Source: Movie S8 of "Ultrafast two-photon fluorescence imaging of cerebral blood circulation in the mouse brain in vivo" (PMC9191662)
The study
The authors add an ultrafast line-scanning module (FACED) to a two-photon microscope and use it to film blood flow in the cortex of wild-type (C57BL/6J) mice through a cranial window.

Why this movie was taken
It is part of the mapping of flow inside larger superficial vessels in head-fixed, awake mice. Right panel: raw image. The blood plasma is labelled with an injected dextran-conjugated dye (FITC or Rhodamine B; which one is not stated here) and is bright; red blood cells are unlabelled and dark. Left panel: velocity map computed from the images by SIFT flow. Colour gives speed in mm/s (colour bar); black arrows give direction and, by their length, speed. Values outside a hand-drawn vessel outline are set to zero. Imaging was at 1,000 frames per second; the printed clock runs from 0.000 to 0.950 s, and many movie frames may be repeats. Stated field 50 µm × 100 µm; no scale bar.

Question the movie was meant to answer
How are flow speed and direction distributed across the vessels at a venous junction, and do they change over time?

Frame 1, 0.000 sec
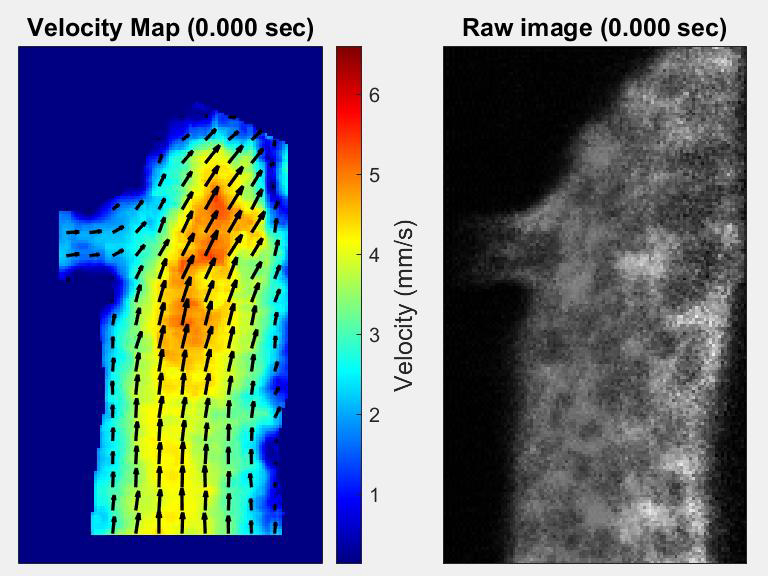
A superficial cortical vein is collecting blood here: a tributary about 12 µm wide drains into a trunk about 32 µm wide, and the merged stream leaves along the trunk as it bends toward the tributary-free side. Such veins carry blood from the capillary beds back toward the dural sinuses. Converging arrows support this drainage pattern, since trunk and tributary both flow into the junction. The red cells appear as crowded dark gaps in the labelled plasma, and their moving texture lets flow be tracked.

In the trunk, flow is fastest near the axis, about 4–4.5 mm/s upstream, and slower toward the walls, as expected from viscous drag. The core reaches about 5 mm/s around the junction, but it speeds up before the tributary mouth. The tributary's cells move at only about 2 mm/s, so if both vessels are round it adds less than a tenth to trunk flow. A lumen that narrows in depth, or an imaging plane nearer the axis, probably explains the speed-up better.

The near-zero map speeds along the wall opposite the tributary and at the downstream end are failed tracking: cells there move at about 2.5 and 4–5 mm/s. Bright plasma patches lie along that wall, but plasma signal on the tributary side is capped, so they need not mean fewer cells.

One frame cannot show whether this flow is steady.

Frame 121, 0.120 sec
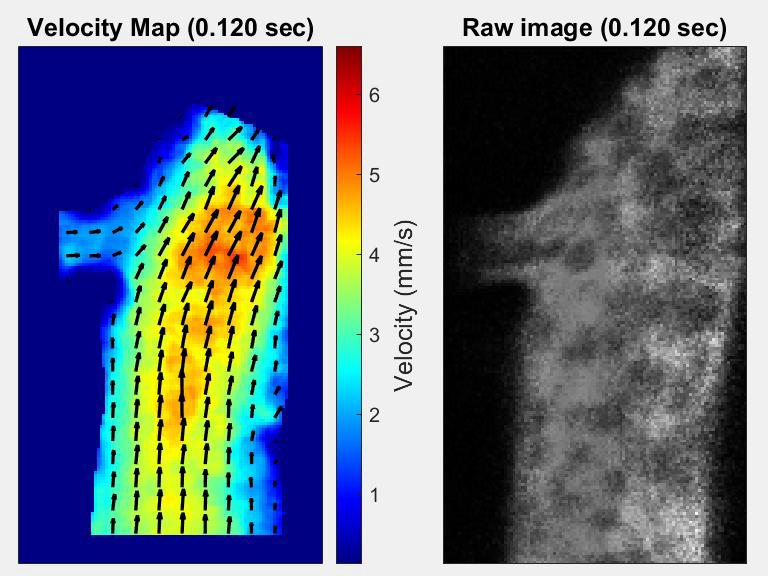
The junction keeps draining in the same direction, but flow rises and falls everywhere at once. Red cells tracked on the trunk's upstream axis slow from about 4.1 to 3.8 mm/s near 0.035 s, quicken to about 4.2 mm/s near 0.08 s, then ease to about 4.0 mm/s by 0.120 s. The junction core follows, from about 4.6 to 5.0 and back to 4.6 mm/s, and so does the tributary, between about 2.0 and 2.35 mm/s. A swing shared by both feeders and the outflow fits a pressure pulse, and its length of roughly 0.1 s suits an awake mouse's heartbeat, though one cycle proves little.

In the map the fast stream also spreads toward the wall opposite the tributary and measurable flow reaches farther downstream. The cells themselves keep moving at 4–5 mm/s downstream throughout, so that reach is recovered tracking, not faster blood.

At these speeds, blood crosses the field in about 25 ms, so the red cells have been replaced several times. A plasma-bright zone along the far wall nevertheless keeps reforming, suggesting a recurring cell-poor margin, although uneven illumination or focus could contribute.

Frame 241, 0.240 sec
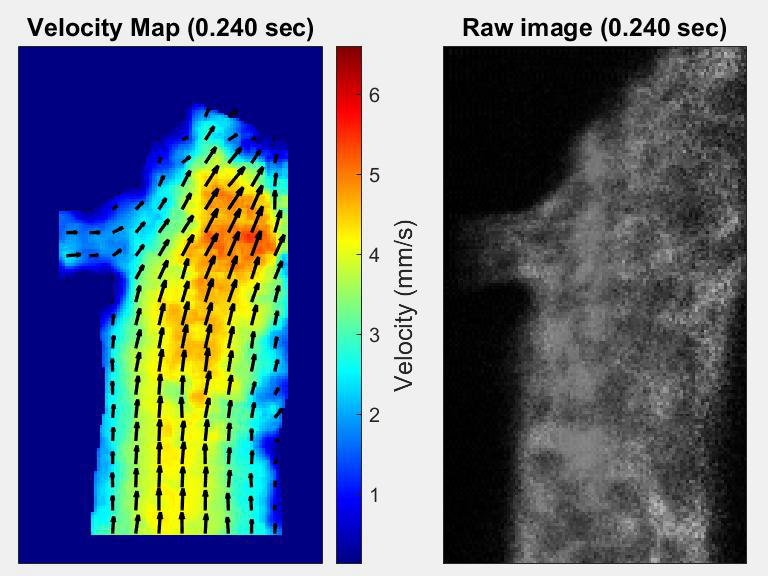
The vein's flow rises and falls a second time, which strengthens the case for a heartbeat-driven pulse. The junction core climbs from a trough near 0.135 s to about 5.1–5.2 mm/s around 0.185 s, then falls to about 4.6–4.7 mm/s by 0.235 s. The upstream trunk swings with it, from about 3.85 to 4.3 and back to 4.0 mm/s, and tracked tributary cells quicken from about 2.05 to 2.3 mm/s and slow again. The gap of roughly 0.1 s since the previous crest fits awake C57BL/6 mice, whose mean heart rates were 8.1–10.6 beats per second in another study (PMC12822393).

In the map the tributary seems flat at 1.5–2 mm/s, because the map underestimates its small swings. The map's fast stream also leaves the opposite wall by 0.180 s and returns by 0.240 s, but cells tracked near that wall do not follow, so this sideways shift is probably not real. The farther downstream reach noted at 0.120 s did not last, consistent with unreliable tracking there. Along the far wall, the plasma-bright zone breaks up and thins by 0.240 s, suggesting intermittent cell-poor packets rather than a continuous layer.

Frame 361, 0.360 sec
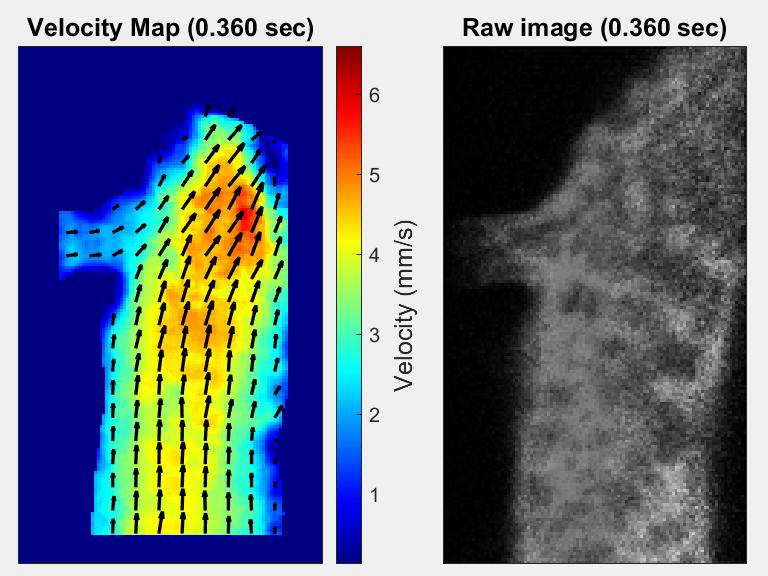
The vein's flow surges a third time, cresting near 0.28 s and falling to a trough near 0.335 s. Red cells on the upstream axis quicken from about 4.0 to 4.4 mm/s and slow to about 3.9; those in the junction core go from about 4.7 to 5.1 and then 4.5 mm/s; the tributary's go from about 2.1 to 2.45 and then 2.0 mm/s. Crests near 0.08, 0.19 and 0.28 s, shared by both feeders and the outflow, make a heartbeat rhythm more plausible. By 0.360 s all segments are rising again.

The map makes the swing look concentrated at the junction, with a core near 5.7 mm/s around 0.300 s and a small 5.5–5.8 mm/s spot near the opposite wall at 0.360 s. The cells do not reach those speeds, so the extra height is probably tracking error. The downstream end reads slow near 0.300 s and faster by 0.340 s while cells there hold about 4–5 mm/s, again a tracking failure.

Plasma-rich blood returns along the far wall, its inner edge scalloped around dark red cells or small clusters. Streaks from the tributary curve into the trunk, consistent with smooth, laminar merging.

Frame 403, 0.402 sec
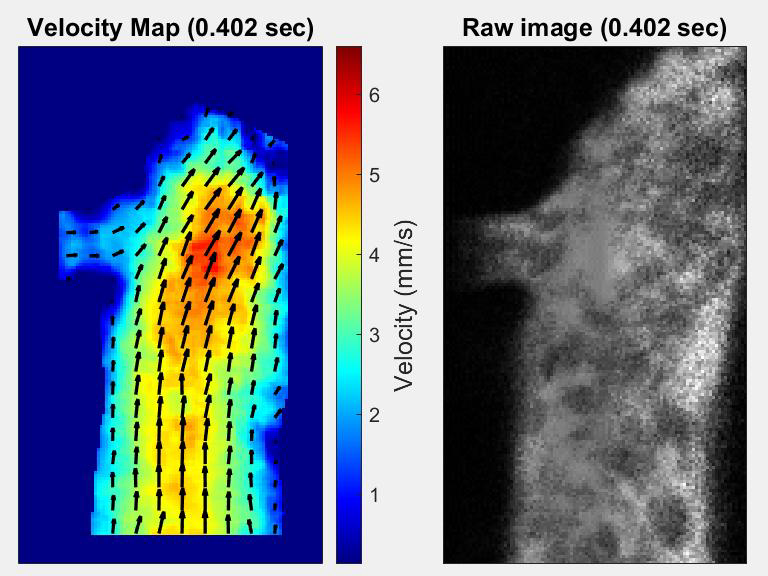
The vein's flow strengthens a fourth time, about 0.1 s after the last crest, and the surge involves every segment in view. The upstream axis reaches about 4.3 mm/s near 0.385 s and the junction core about 5.0 mm/s near 0.39 s, while the tributary's cells reach about 2.45 mm/s. By 0.402 s all have begun to ease slightly. Crests that keep this spacing in trunk and tributary alike fit a heartbeat pulse well.

The map shows the core broadening after 0.374 s and a peak of roughly 5.5 mm/s moving nearer the axis by 0.402 s. That height and late timing are probably partly tracking error, because the cells are already slowing. The map leaves the tributary near 1.5–2 mm/s, too coarse to show its small swing.

Plasma-rich patches along the far wall fade by 0.396 s, and a strong one about 20 µm long is there at 0.402 s, supporting intermittent cell-poor packets. Upstream, a round dark body about 7 µm across could be a single red cell or a tight cluster. Downstream, the measured speed drops again although cells there still move at 4–5 mm/s, so tracking has failed.

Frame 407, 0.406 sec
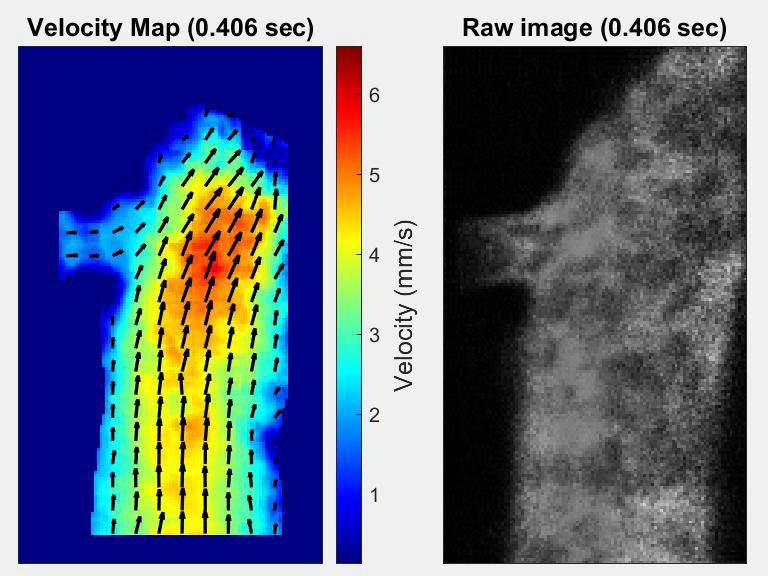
The vein carries its blood on with almost no change in speed over these 4 ms: cells in the junction core move at about 4.8 mm/s, and those in the tributary at about 2.3 mm/s. That is expected, because the swings so far take roughly 100 ms. The map, which also changes too slowly to show faster events, reads about 5.5 and 1.5–2 mm/s here, somewhat too high and too low.

The interval is short enough to follow individual features. A dark red-cell cluster just off the trunk's axis travels about 17 µm, or 4–4.5 mm/s, while the plasma-rich patch by the far wall advances about 12 µm, close to 3 mm/s. The slower flow at that wall is therefore real shear, although the near-zero readings elsewhere along it are not.

The patch keeps its place along the wall as it moves but dims and frays, which supports a carried packet of cell-poor plasma. Red cells are probably shearing and mixing into it, though some plasma could also be shifting out of focus.

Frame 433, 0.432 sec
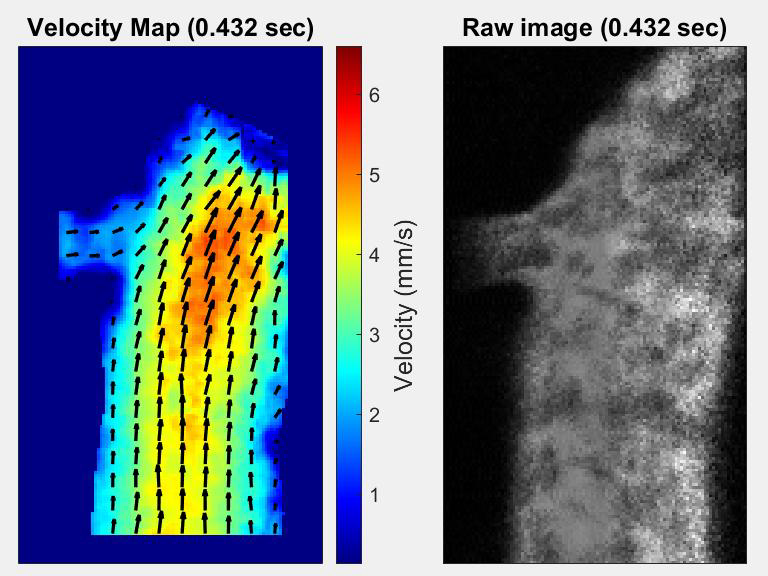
The vein comes down from its fourth surge. Between 0.406 and 0.432 s the junction core's red cells slow from about 4.8 to 4.6 mm/s, the upstream trunk's from about 4.2 to 4.0 mm/s, and the tributary's from about 2.3 to 2.15 mm/s. Each falls by roughly the same fraction, about 5%, as a pressure pulse through connected vessels would require. The low comes about 0.1 s after the previous one, so a heartbeat pulse remains the best explanation. The map keeps its core at 5.5–5.6 mm/s until about 0.416 s and so lags behind the cells.

Blood along the wall opposite the tributary becomes richer in plasma. Its thin bright margin gives way to broader patches by 0.432 s, divided by a red-cell-rich band across the trunk. About one transit has passed, so this is probably new blood with unevenly packed cells, not the earlier packet spreading.

Red cells in the tributary at times line up in streaks along its axis, supporting laminar entry.

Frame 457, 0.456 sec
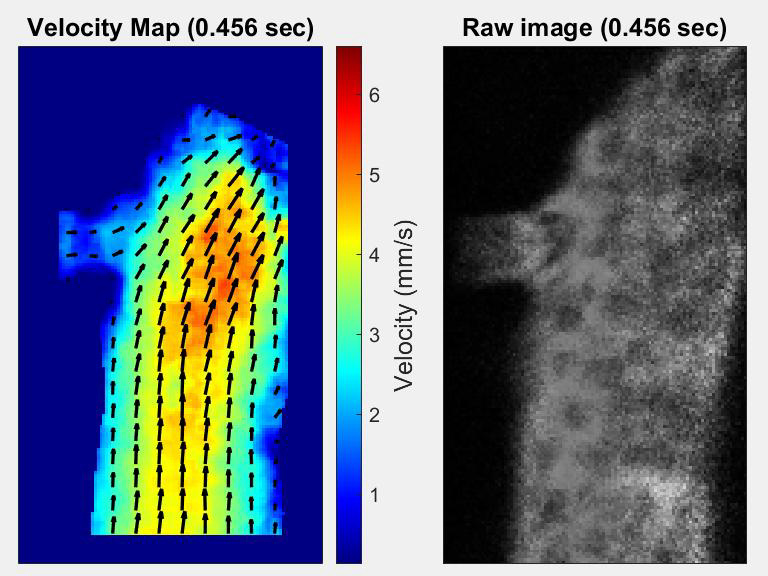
The vein passes its low point and starts to speed up again. The low, near 0.435 s, comes about 0.1 s after the previous one, as a heartbeat rhythm predicts. By 0.456 s red cells on the upstream axis have quickened from about 4.0 to 4.1 mm/s, those in the junction core from about 4.6 to 4.8 mm/s, and those in the tributary from about 2.15 to 2.3 mm/s. The map does not show this turn clearly, and its tributary reading drops to about 1–1.5 mm/s. Cells there can be followed throughout without slowing, so inflow has not fallen; the map is losing them.

Plasma-rich patches pass along the far wall, outline dark red cells near 0.444 s, form a narrow margin at 0.448 s and fade by 0.456 s as another enters upstream. In the tributary-side half, separate round dark bodies of about 4–6 µm are probably single red cells. Plasma there looks uniformly smooth because its signal is capped, so the far wall's plasma excess is easily overstated.

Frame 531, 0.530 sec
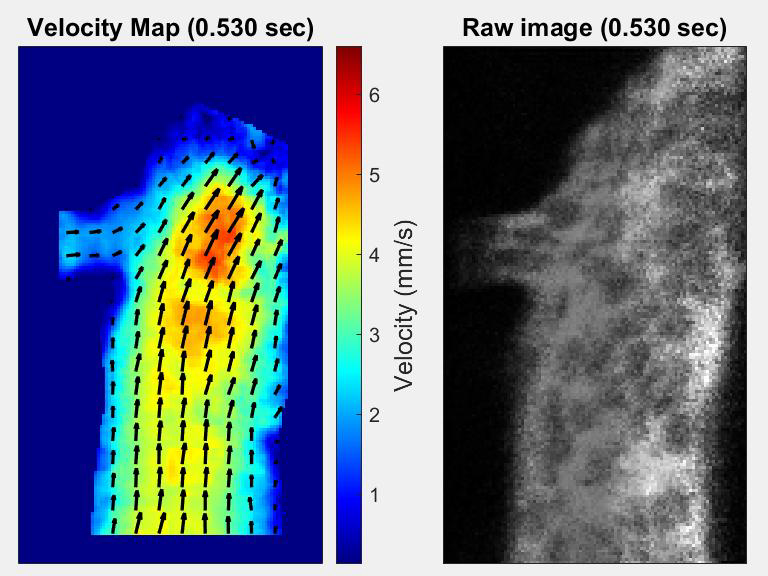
The vein's flow crests a fifth time, and trunk, junction and tributary rise and fall together. Near 0.48 s red cells move at about 4.3 mm/s on the upstream axis, 5.0 mm/s in the junction core and 2.45 mm/s in the tributary. By 0.530 s these have eased to about 3.9, 4.7 and 2.1 mm/s. The crest again comes about 0.1 s after the last, so both timing and distribution fit a heartbeat pulse.

The map misleads here. It puts the core's peak near 0.518 s, at 5.7–5.8 mm/s, when the cells are already slowing. Its tributary reading sinks to about 1 mm/s near 0.48 s, when the cells there are at their fastest, and then climbs back. Red-cell streaks meanwhile curve smoothly from the tributary into the trunk.

Plasma-rich packets keep arriving along the opposite wall, and a broad one, about 20 µm long, is there by 0.530 s. The downstream end again reads near zero although cells cross it at 4–5 mm/s, a tracking failure.

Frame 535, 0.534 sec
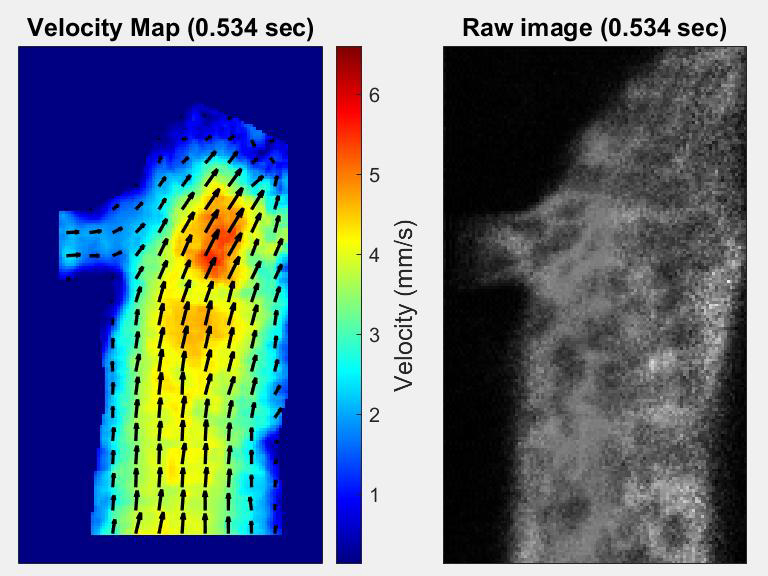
The vein's flow hardly changes over these 4 ms, near the low point between pulses: cells in the junction core move at about 4.6–4.7 mm/s and those in the tributary at about 2.1 mm/s. The blood itself moves on.

At the tributary mouth, two elongated dark bodies, probably red cells or small clusters, turn downstream side by side. They cover about 5 µm in 2 ms, roughly 2.5 mm/s, so the faster trunk stream may be starting to draw them along. A plasma-rich strip angles from the mouth's upstream corner between these cells and the trunk's. It is probably cell-poor plasma from both vessels' walls, brought together where the streams meet; a two-dimensional simulation of converging small vessels likewise formed a cell-free region at the tip of the confluence (PMC4735796).

Along the opposite wall, the plasma-rich patch advances about 12 µm, close to 3 mm/s, while it dims. The broader packet behind it breaks into smaller patches, consistent with shear and red-cell mixing, though plasma leaving focus could also contribute.

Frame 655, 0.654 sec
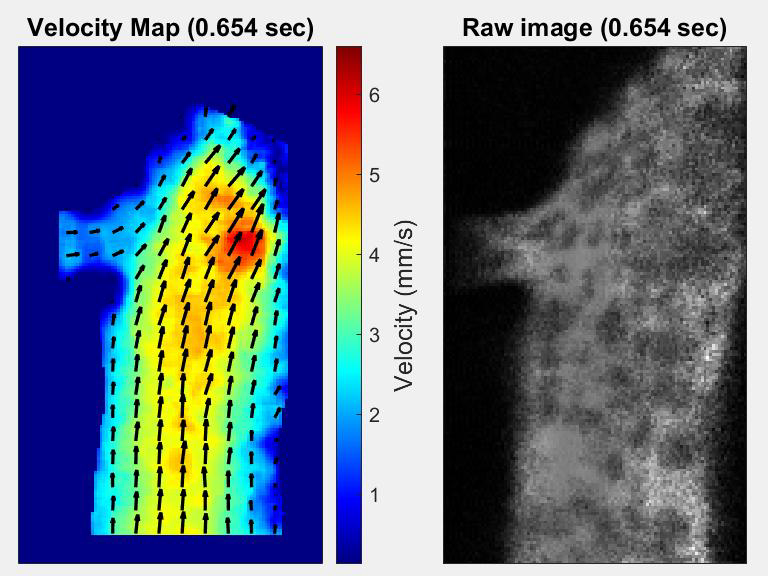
The vein completes a sixth pulse on time. Red cells speed up together in the upstream trunk (to about 4.2 mm/s), junction core (about 5.0–5.1 mm/s) and tributary (about 2.4 mm/s) around 0.585 s, roughly 0.1 s after the last crest. They slow together to about 3.9, 4.4 and 2.1 mm/s near 0.635 s, then begin to recover by 0.654 s. The whole junction obeys one rhythm, as a heartbeat pulse would produce.

The map shows the same surge as a wider core, near 5.6 mm/s by 0.574–0.594 s. By 0.654 s, however, its core shrinks to a spot about 6 µm wide, near 6 mm/s, close to the wall opposite the tributary. Cells tracked around that place move at only about 4.8 mm/s, so the spot is mistracking of a passing cell pattern, not a jet.

Around the tributary mouth, small separate dark bodies, probably single red cells, lie in loose rows. Upstream, a smooth plasma-rich gap about 10 µm across occupies the trunk's tributary-side half, so cell-poor pockets are not confined to the far wall.

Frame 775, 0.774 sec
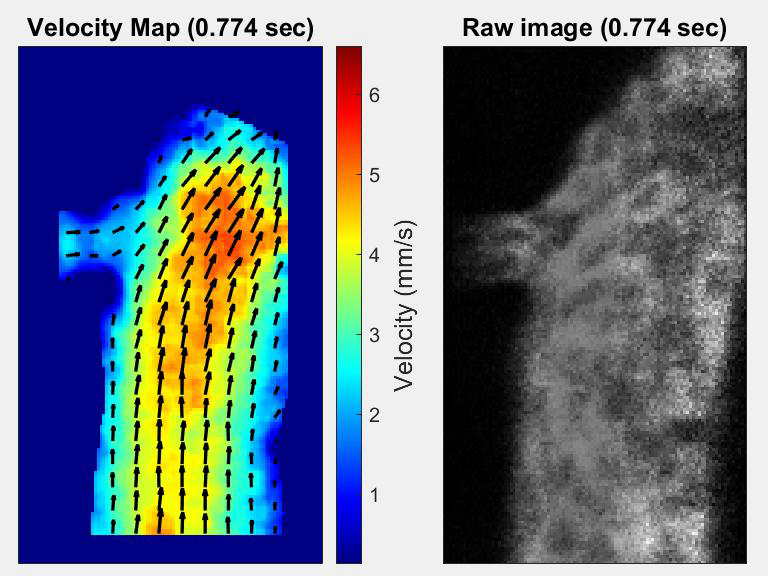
The vein goes through its seventh pulse while the drainage pattern holds. Red cells crest near 0.69 s, at about 4.3 mm/s on the upstream axis, 5.1 mm/s in the junction core and 2.35 mm/s in the tributary, then slow together to about 3.9, 4.5 and 2.0 mm/s near 0.74 s. By 0.774 s all are rising again. The crest follows the last by about 0.1 s, so the heartbeat rhythm continues. The map shows the same swing in the trunk, and its 6 mm/s spot gives way to a broader core closer to the axis by 0.694 s, but it leaves the tributary near 1.5–2 mm/s.

From 0.714 s, the map shows fast flow of about 5 mm/s reaching its edge opposite the tributary. Blood cannot slip at a wall, but the lumen extends roughly 5 µm beyond the outline there, and cells in that outer strip move at about 3–4 mm/s.

By 0.774 s, red-cell streaks curve from the tributary mouth into the trunk, consistent with laminar merging. Along the far wall, a plasma-rich strip about 25 µm long is notched by red cells, probably another passing packet.

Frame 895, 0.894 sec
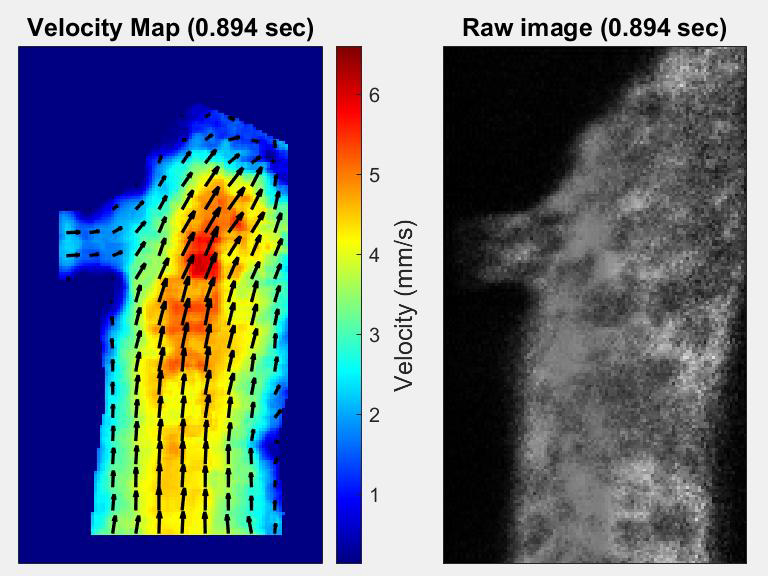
The vein crests, eases and surges again, with feeders and outflow still in step. Red cells crest near 0.79 s, reach a low near 0.84 s and crest again near 0.885–0.89 s. On the upstream axis they go from about 4.3 to 3.95 and 4.35 mm/s, in the junction core from about 5.15 to 4.5 and 5.2 mm/s, and in the tributary from about 2.35 to 2.1 and 2.45 mm/s. The crests are again roughly 0.1 s apart, so this shared swing fits a heartbeat pulse.

The map follows the trunk's swing but not the tributary's: its reading there sinks to about 1.1–1.3 mm/s from 0.81 to 0.86 s and then recovers, while cells can still be followed at more than 2 mm/s. Inflow has therefore not dropped. A 6 mm/s spot tops the map's last surge, about 1 mm/s faster than the cells there, so its height is mistracking.

Near 0.814–0.834 s, round dark red cells or clusters, about 5–8 µm across, pass beside a thin plasma-rich margin at the far wall, suggesting a cell-poor layer; broader patches later replace it.

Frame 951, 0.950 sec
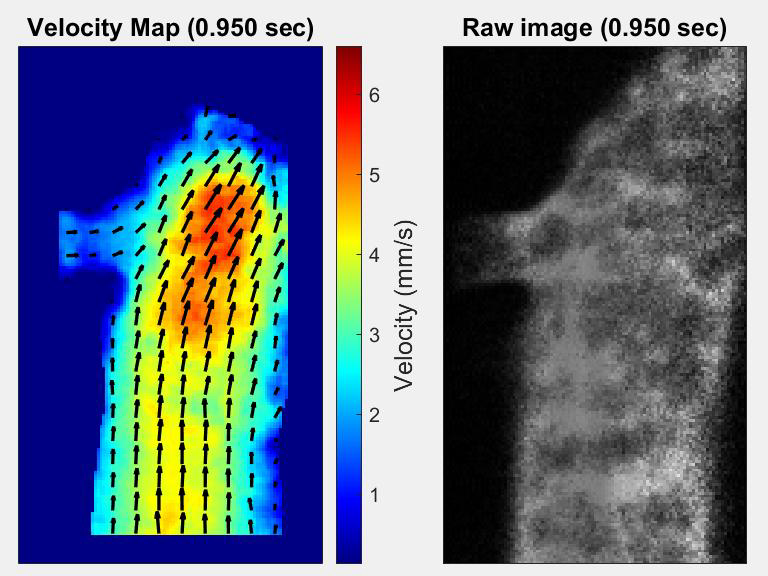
The vein eases from its ninth pulse, with drainage direction unchanged throughout. Red cells in the junction core slow from about 5.2 mm/s at 0.894 s to 4.8 by 0.922 s and about 4.6 by 0.950 s. Those on the upstream axis fall from about 4.3 to a low of 3.9 mm/s near 0.937 s and then pick up slightly. The tributary's cells slow and recover too, so feeders and outflow change together, as a heartbeat pulse would require.

The map holds a core near 6 mm/s through 0.922 s before dropping. Cells passing that spot reach only about 5 mm/s, so its persistence probably reflects smoothing of a tracking error over time, not a lasting jet or a local narrowing.

At 0.922 s, red cells and plasma form arches across the trunk, bowed downstream, consistent with the axis outrunning the walls. By 0.950 s a flatter red-cell band crosses upstream, followed by a plasma-rich packet, perhaps not yet much sheared. Overall, stable laminar merging with nine pulses about 0.1 s apart fits best. The rate and the shared timing point strongly to the heartbeat, though without a heartbeat recording the source remains unproven.

